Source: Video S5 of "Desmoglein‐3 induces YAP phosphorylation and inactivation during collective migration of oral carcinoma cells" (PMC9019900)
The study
The authors compare Hippo-YAP pathway genes and proteins in a panel of human oral keratinocyte lines (normal, dysplastic and carcinoma), then alter YAP, TAZ or the desmosomal cadherin DSG3 in carcinoma lines and measure cell migration.

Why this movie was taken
It is the control film of a scratch wounding assay. H413 cells, a human buccal squamous carcinoma line, stably carry the empty vector (Vect Ct); the companion film, Video S6, shows H413 cells carrying full-length DSG3 with a Myc tag (hDsg3.myc). Confluent cells were treated with mitomycin C (10 µg/ml, 3 h) to exclude effects of proliferation, scratched, and filmed from 4 h later. Single panel, greyscale transmitted light, no fluorescent marker. Stated interval 20 min for 15 h, played at 5 frames per second; the file has 51 frames, slightly more than that implies. No clock or scale bar is visible. The caption identifies the film; no label in the frames distinguishes it from Video S6.

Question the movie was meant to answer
How do the cells at the two wound edges behave over time in the control line, for comparison with the DSG3 line?

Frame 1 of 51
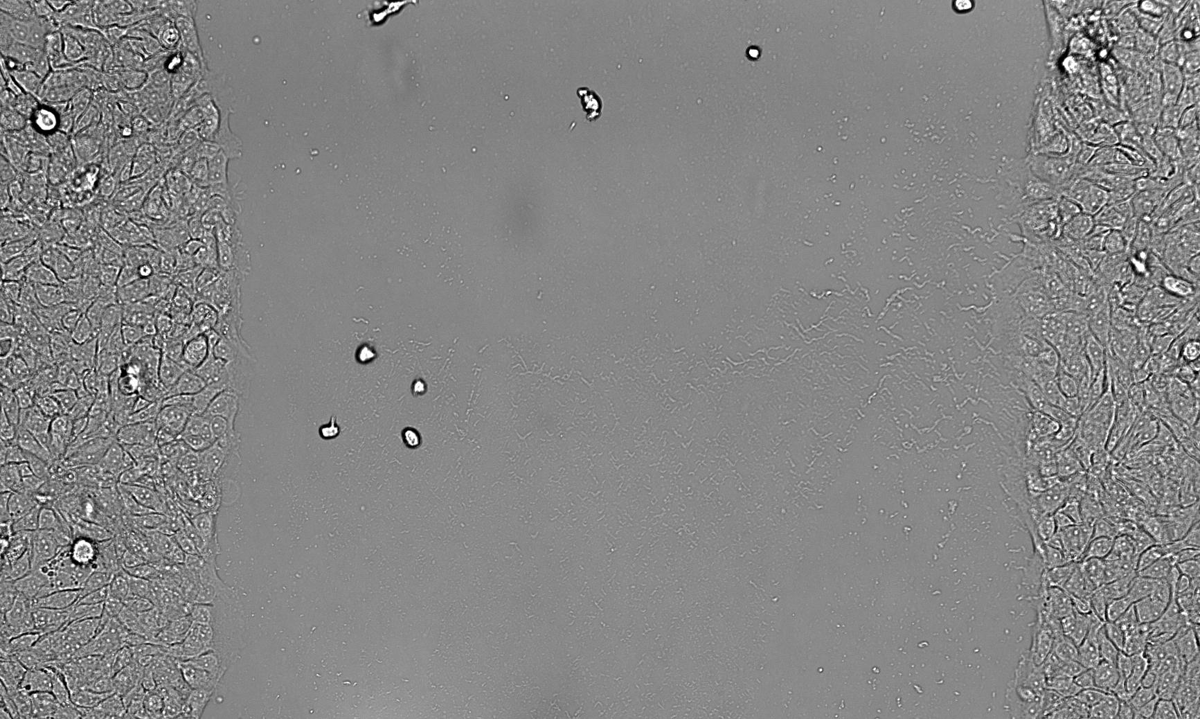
The two facing sheets of H413 buccal carcinoma cells have lost neighbours on one side, and their margin cells are starting to turn that free edge into a front. In keratinocyte sheets generally, E-cadherin junctions couple the actin of adjacent cells and desmosomes, which contain cadherins such as DSG3, couple their keratin. A free edge typically triggers Rac- and Arp2/3-driven lamellipodia, which grip the substrate through integrins and pull followers along through those junctions. Mitomycin C crosslinks DNA and blocks division, so closure should depend on migration and spreading. This empty-vector line sets the baseline for asking whether extra DSG3 changes how the edges advance.

Four hours after scratching, both sheets are still confluent and packed, with nucleoli visible in many cells, and the gap is wide with fairly straight borders. Thin, low-contrast skirts fringe some margin cells on both sides, probably early lamellipodia, but one frame cannot show whether they are advancing. No leader cells or fingers stand out. The short wavy threads on the bare substrate, densest near one edge, are probably matrix or membrane remnants left by the scraped cells. The few compact, refractile bodies in the gap are probably detached or dying cells.

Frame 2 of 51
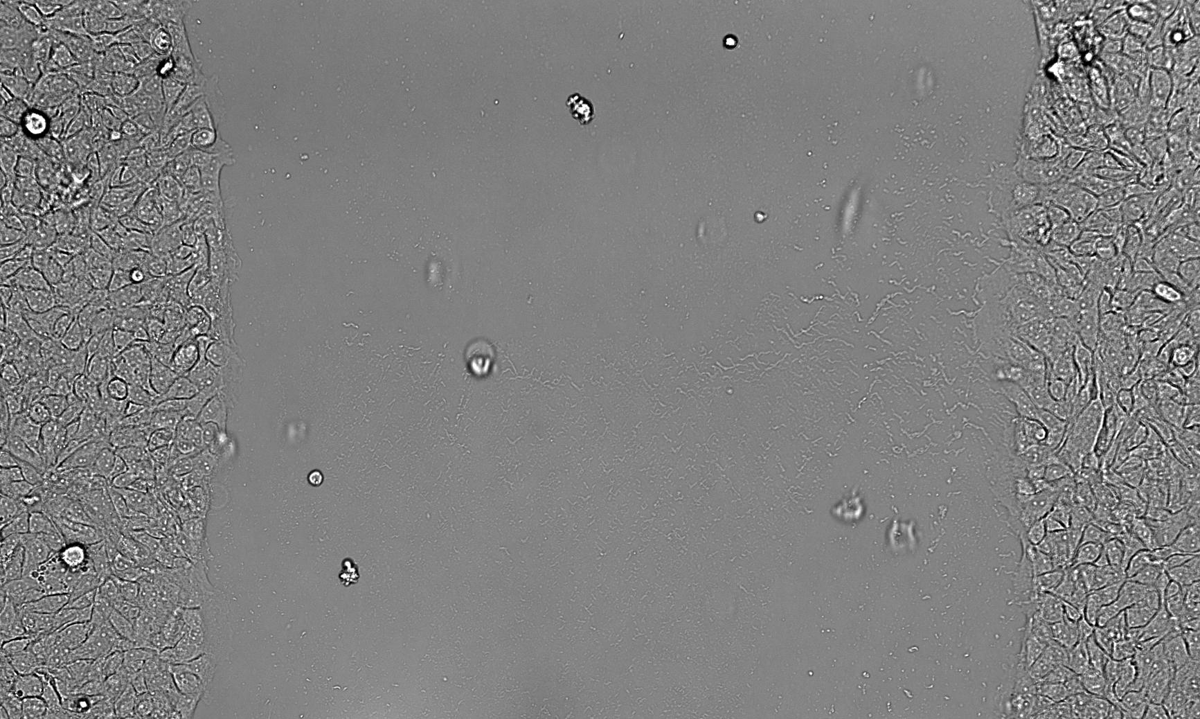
Over these 20 minutes the two H413 sheets hold together and mostly reshape their margins rather than advance. Once the small sideways shift of the whole field is discounted, the left border shows no clear net gain. Its margin cells still carry thin fringes whose outlines differ slightly, as expected if lamellipodia extend and retract before their integrin adhesions mature. The fringes on the right-hand sheet look a little broader in places, probably cells flattening onto the substrate, but one interval cannot establish steady spreading. The cells behind keep their packing, with no breakaway cells.

The loose bodies in the gap have mostly changed position or gone, and several now sit out of focus, so they are floating in medium rather than crawling. Some bright debris has also left the top of the sheets, which fits shed or dying cells. The wavy threads stay put, supporting the idea of substrate-bound remnants.

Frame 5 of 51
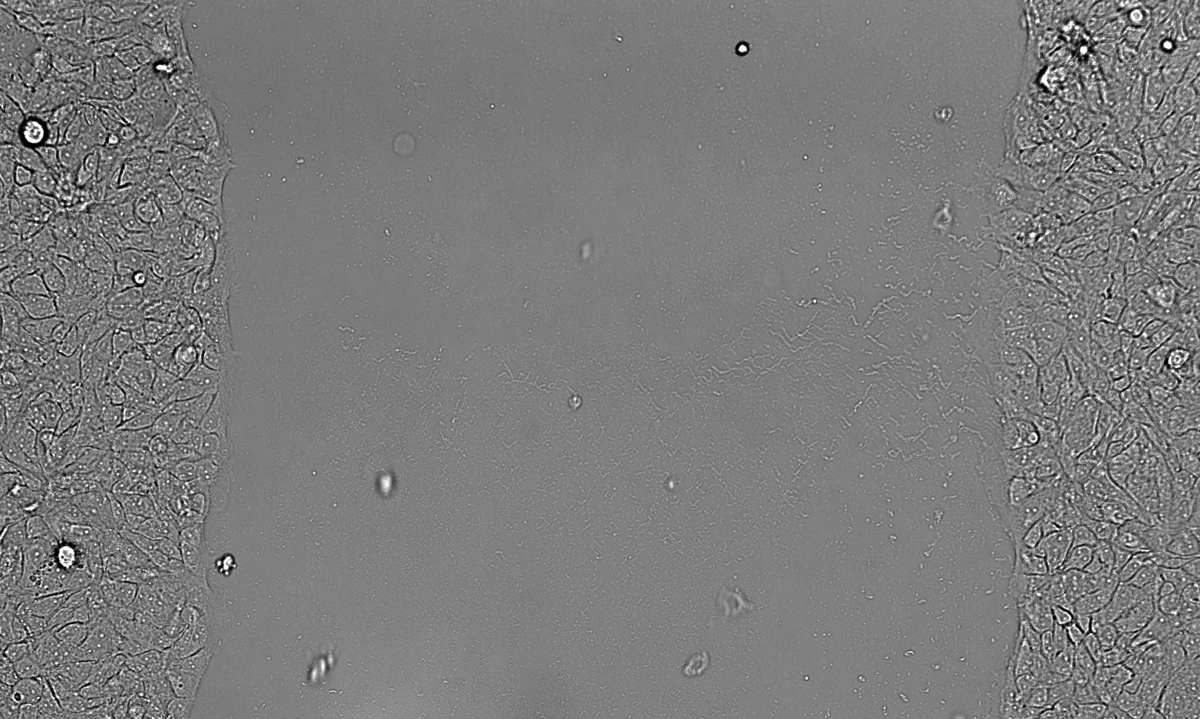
Over this hour the right-hand sheet begins a slow, local advance. Measured against the fixed threads on the substrate, its upper margin moves into the gap by less than a cell width. One margin cell has carried its nucleus forward and lies under a broader, ragged fringe. A displaced cell body means traction on the substrate, not just lamellipodial flicker, and probably reflects integrin adhesions that hold long enough for actomyosin to pull the cell forward. Lower on this margin the gain is less clear, and the left-hand sheet advances very little.

No gaps open behind the moving margin. Neighbouring cells change shape and stay in contact, which fits junctions passing the pull backward, though the film cannot separate desmosomes from E-cadherin junctions. Deeper in the right-hand sheet, a compact refractile cell becomes flatter and duller, probably re-spreading. It shows no clear split into two daughters, so this gives no evidence of division despite mitomycin C.

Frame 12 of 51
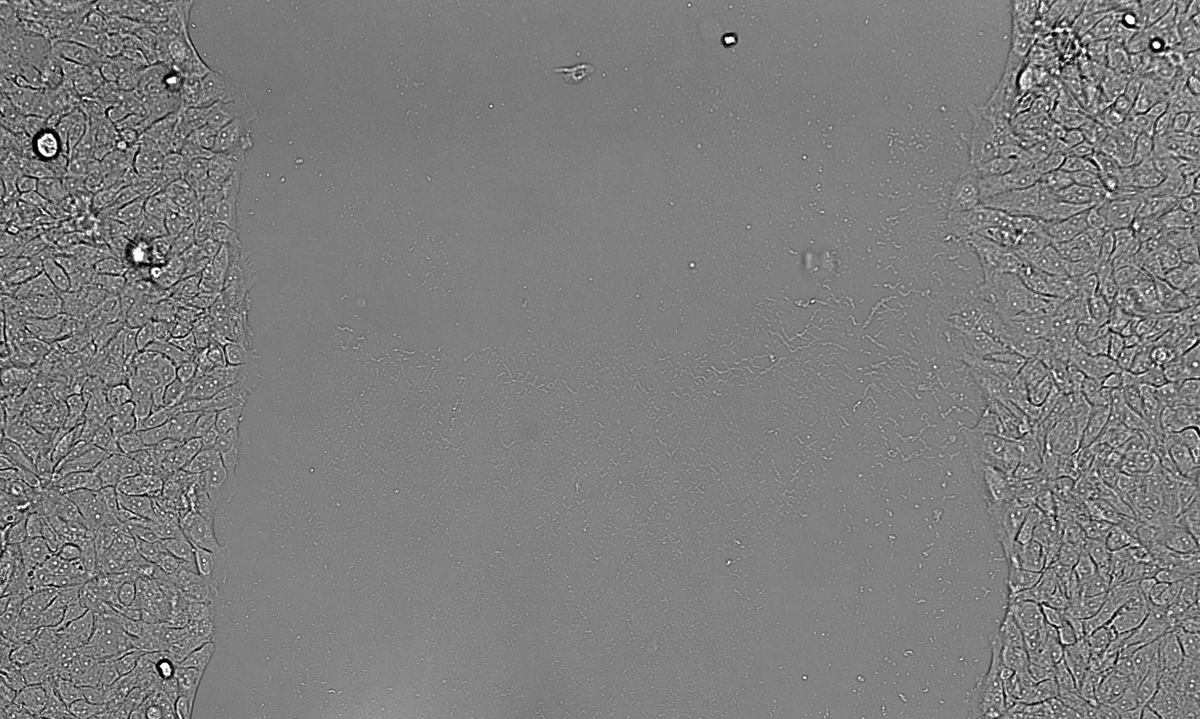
Both H413 sheets are now migrating, and the right-hand one is still ahead. Over about 2 h 20 min its upper and middle margin advances by roughly a cell width relative to the fixed threads, while its lower part gains less. The margin cell seen earlier keeps carrying its nucleus forward, so its traction is sustained. Cells behind this stretch have lengthened toward the gap, probably because the pull from the front is aligning their actomyosin. They remain joined, so this is a collective front with shallow bulges rather than escaping single cells.

The left-hand sheet now makes a clear but smaller gain along its upper half, with ragged, probably lamellipodial fringes, while its lowest part barely moves. Threads lie ahead of the fast stretch on the right, but they are densest beside the slower margin just below it. If they are adhesive matrix they might help integrins grip, yet their density alone does not predict speed here. The new bright clump on the left-hand sheet is probably drifting debris that has settled there.

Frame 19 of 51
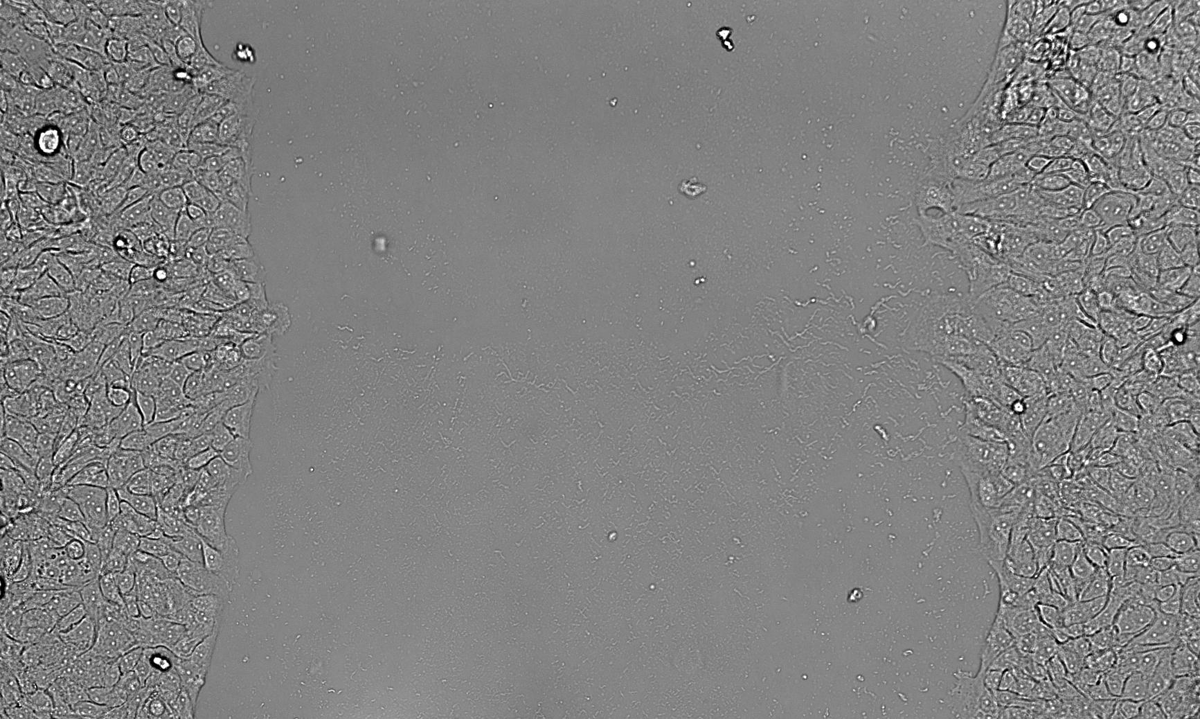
Local leader-like cells are now shaping both fronts. On the left-hand sheet, one margin cell near mid-height first broadens a fringe, then spreads a fan-shaped lamellipodium, and its body follows, gaining about a cell width. That order fits Rac-driven protrusion, then adhesion and actomyosin pulling. The margin just above it barely moves.

The right-hand sheet advances by about a cell width at an upper bulge and somewhat less at a second one below. Behind the upper one, elongated followers converge on the tip cell, a short finger still joined to the sheet, so tension is probably passing back through its junctions. The margin between the bulges lags in a smooth concave arc, gaining about half as much as the upper bulge; a contractile actin cable could be holding it, which this unlabelled film cannot show. The lowest margin keeps creeping forward by less than a cell width.

The left-hand leader arises at the upper limit of a field of finer, sparser threads than those on the right, so dense threads are not required for fast local advance. Most of the bright clump on that sheet has gone, so it had only lodged there briefly.

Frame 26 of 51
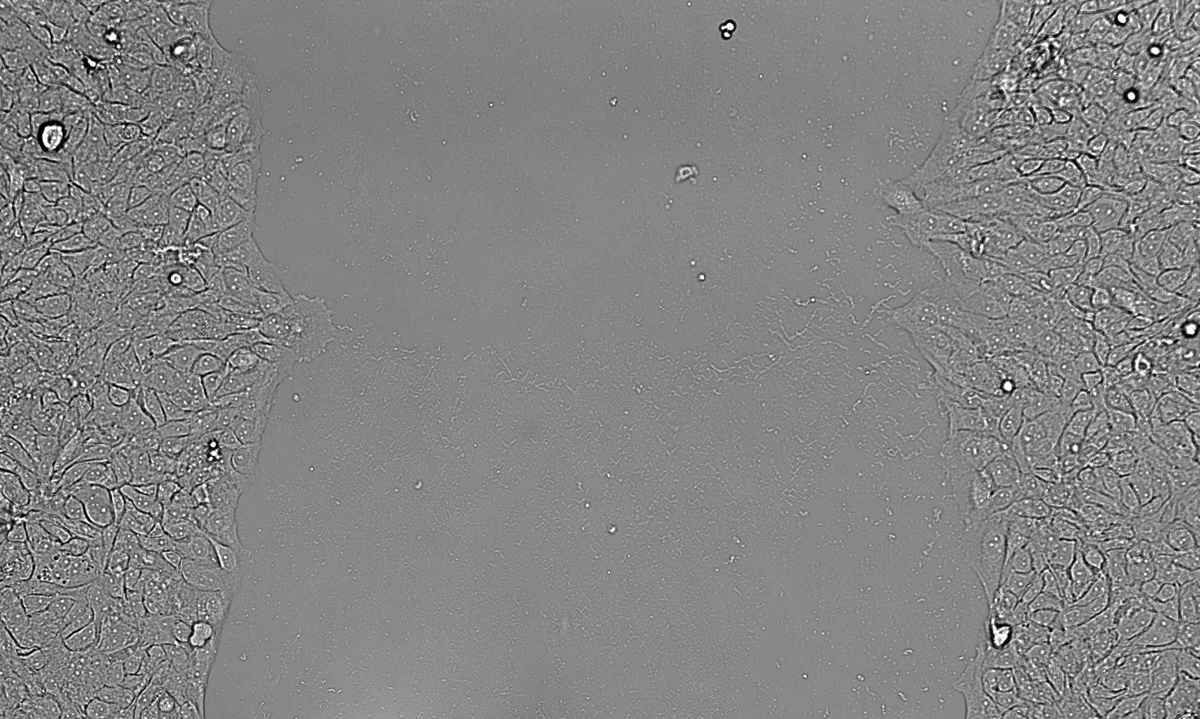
The leader-like cells on both H413 fronts keep pulling, and the sheets follow as joined fingers. On the left, the leader advances about another cell width, its nucleus moving up behind a broad, ragged fan, probably a Rac-driven lamellipodium. Cells behind it lengthen toward it, while the margin above and far below gains little. Across from it, the upper tip cell starts compact, then narrows and stretches forward on a short neck without detaching, as expected if its front grips while followers hold its rear. The bulge below sharpens to a point and reaches nearby threads.

The lagging arc between these bulges also moves forward, though only about half to two-thirds as far as the tips. It is slowed rather than pinned, so any cable there does not stop neighbours from crawling or being drawn in from its sides.

Near the lower left margin, one cell rounds into a smooth sphere within 20 min, stays round for about an hour and then pinches into two lobes. That sequence looks like mitosis reaching cytokinesis, so mitomycin C may not have stopped every cell. Near the lower right margin, another cell contracts into an angular, highly refractile body, which better fits a detaching or dying cell.

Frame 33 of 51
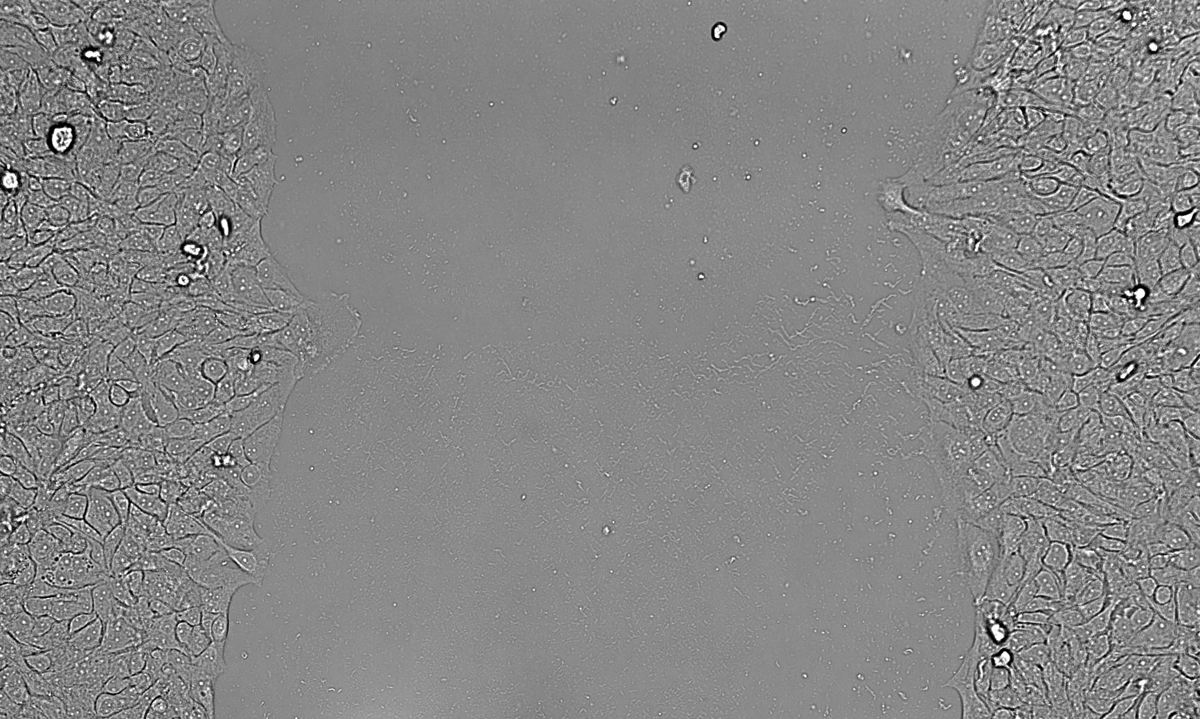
Both H413 fronts are evening out: lagging margins catch up while the right-hand leaders stall. The upper right tip cell hardly advances over about 2 h 20 min. It stays joined by a short neck, compact, with strongly elongated followers behind it, so their hold probably now balances its traction. The point below it pulls back early by less than a cell width, as expected if its adhesions had not matured, while the arc between them gains about a cell width. The previously slower margin further down gains about half a cell width.

The left-hand leader's fan changes outline but keeps widening, and its rim gains most of a cell width over the threads, so probably Rac-driven protrusion is being consolidated by adhesion. Far below it, the lower margin that barely moved before now pushes out a shallow bulge, so migration no longer depends on one leader.

The rounded cell at the lower left cleaves into blebbing lobes within 20 min, then loses its refractility and flattens over the next hour into what look like two adjoining cells. A division is the likeliest reading; mitotic exit with blebbing but no completed split is possible. The contracted cell at the lower right stays refractile, and a second bright body, formed by contraction just below it, joins it; both fit dying or detaching cells.

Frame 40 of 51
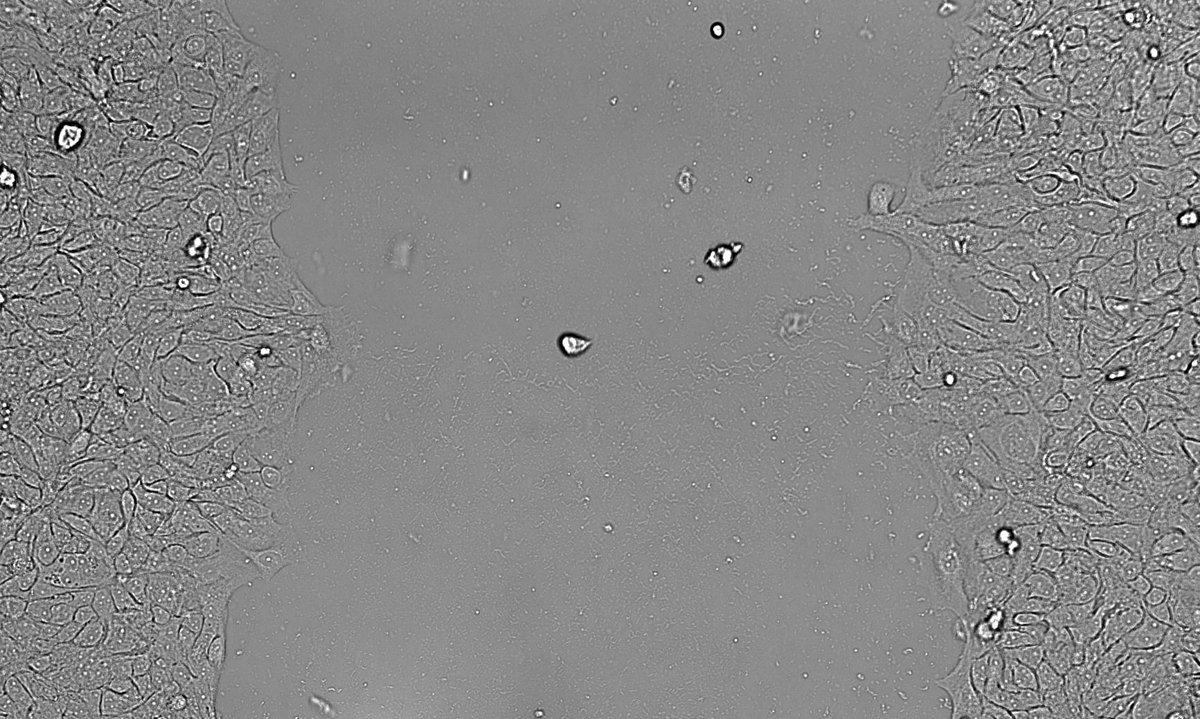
The right-hand H413 sheet now moves as a broad front with several sites of advance. Its middle margin gains about a cell width over the fixed threads and overlaps several of them, and nearer the bottom a large, flat margin cell carries its nucleus forward about as far. Broad fringes lead and nucleated bodies follow without gaps, so many margin cells probably crawl on their own Rac-driven lamellipodia while junctions keep them together. The point that pulled back earlier is absorbed into this broader front.

The upper right tip cell rounds up, and a thin, pointed process extends beneath it into the gap by about a cell width. The process is continuous with an elongated follower that apparently carries a cluster of bright granules, and the cluster moves forward as the process extends. A follower is therefore probably taking over while the original leader loses its grip on the substrate; the rounded cell still rests against it, but its own link to the sheet is unclear.

The left-hand leader gains little, while margins above and below it move forward and one lower cell forms a new point. The lowest left margin still barely moves.

At the lower right, further rounded bodies come and go, probably loose debris, but the cell that contracted earlier remains refractile in place.

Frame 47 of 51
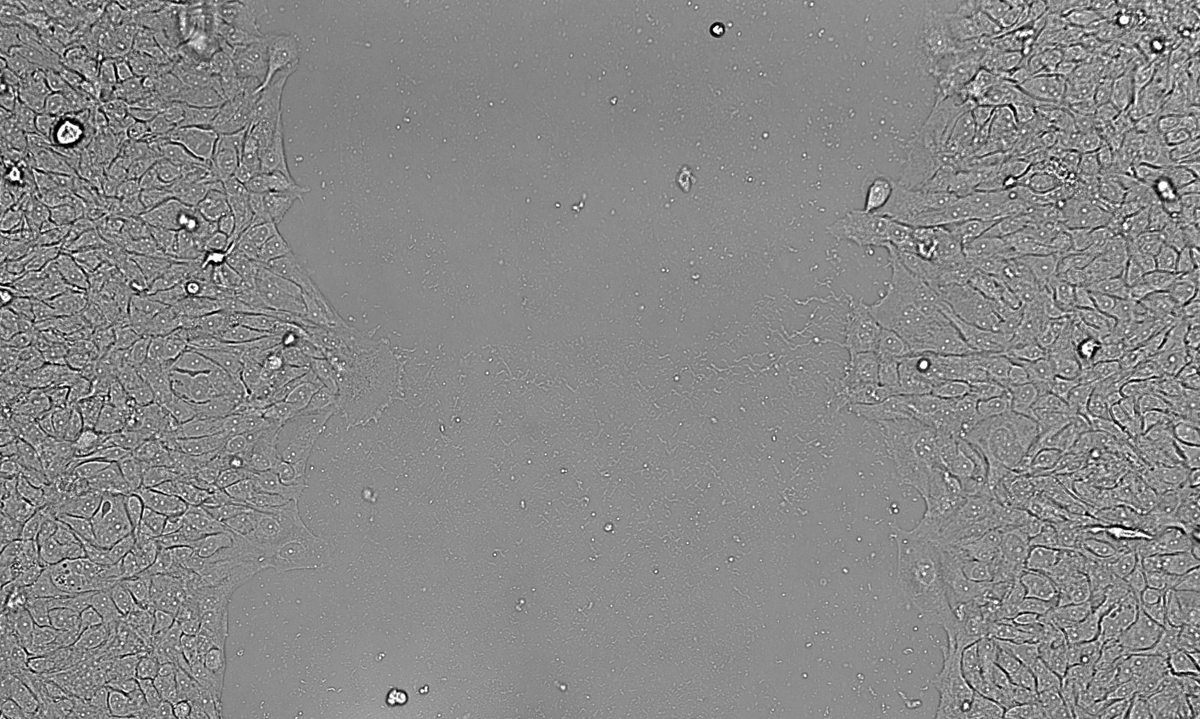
The H413 fronts are advancing through several joined leaders at once, with the left-hand leader active again and the right-hand middle still fastest. The left-hand leader spreads a wide, ragged fan by about a cell width, probably a renewed Rac-driven lamellipodium, with elongated followers behind it. The point lower down also extends, while the lowest margin stays put. High on the same sheet a new leader-like cell appears: it carries its nucleus about a cell width to the margin behind a fresh fringe, drawing out a long, thin tail that still reaches into the sheet, so its rear is apparently held while its front pulls.

The right-hand middle margin gains another cell width or slightly more, with nuclei close behind its edge. Below it, the large, flat cell keeps pushing out and its nucleus follows, so this is traction rather than spreading alone.

At the upper right, the compact former leader becomes pear-shaped but does not advance. The process beneath it broadens into a fringed front continuous with the elongated follower, which supports a takeover. Between this finger and the middle, the edge bows into a smooth arc; tension across it is plausible, though a cable remains unseen.

The contracted cell at the lower right disappears, probably shed from the sheet. The gap remains wide.

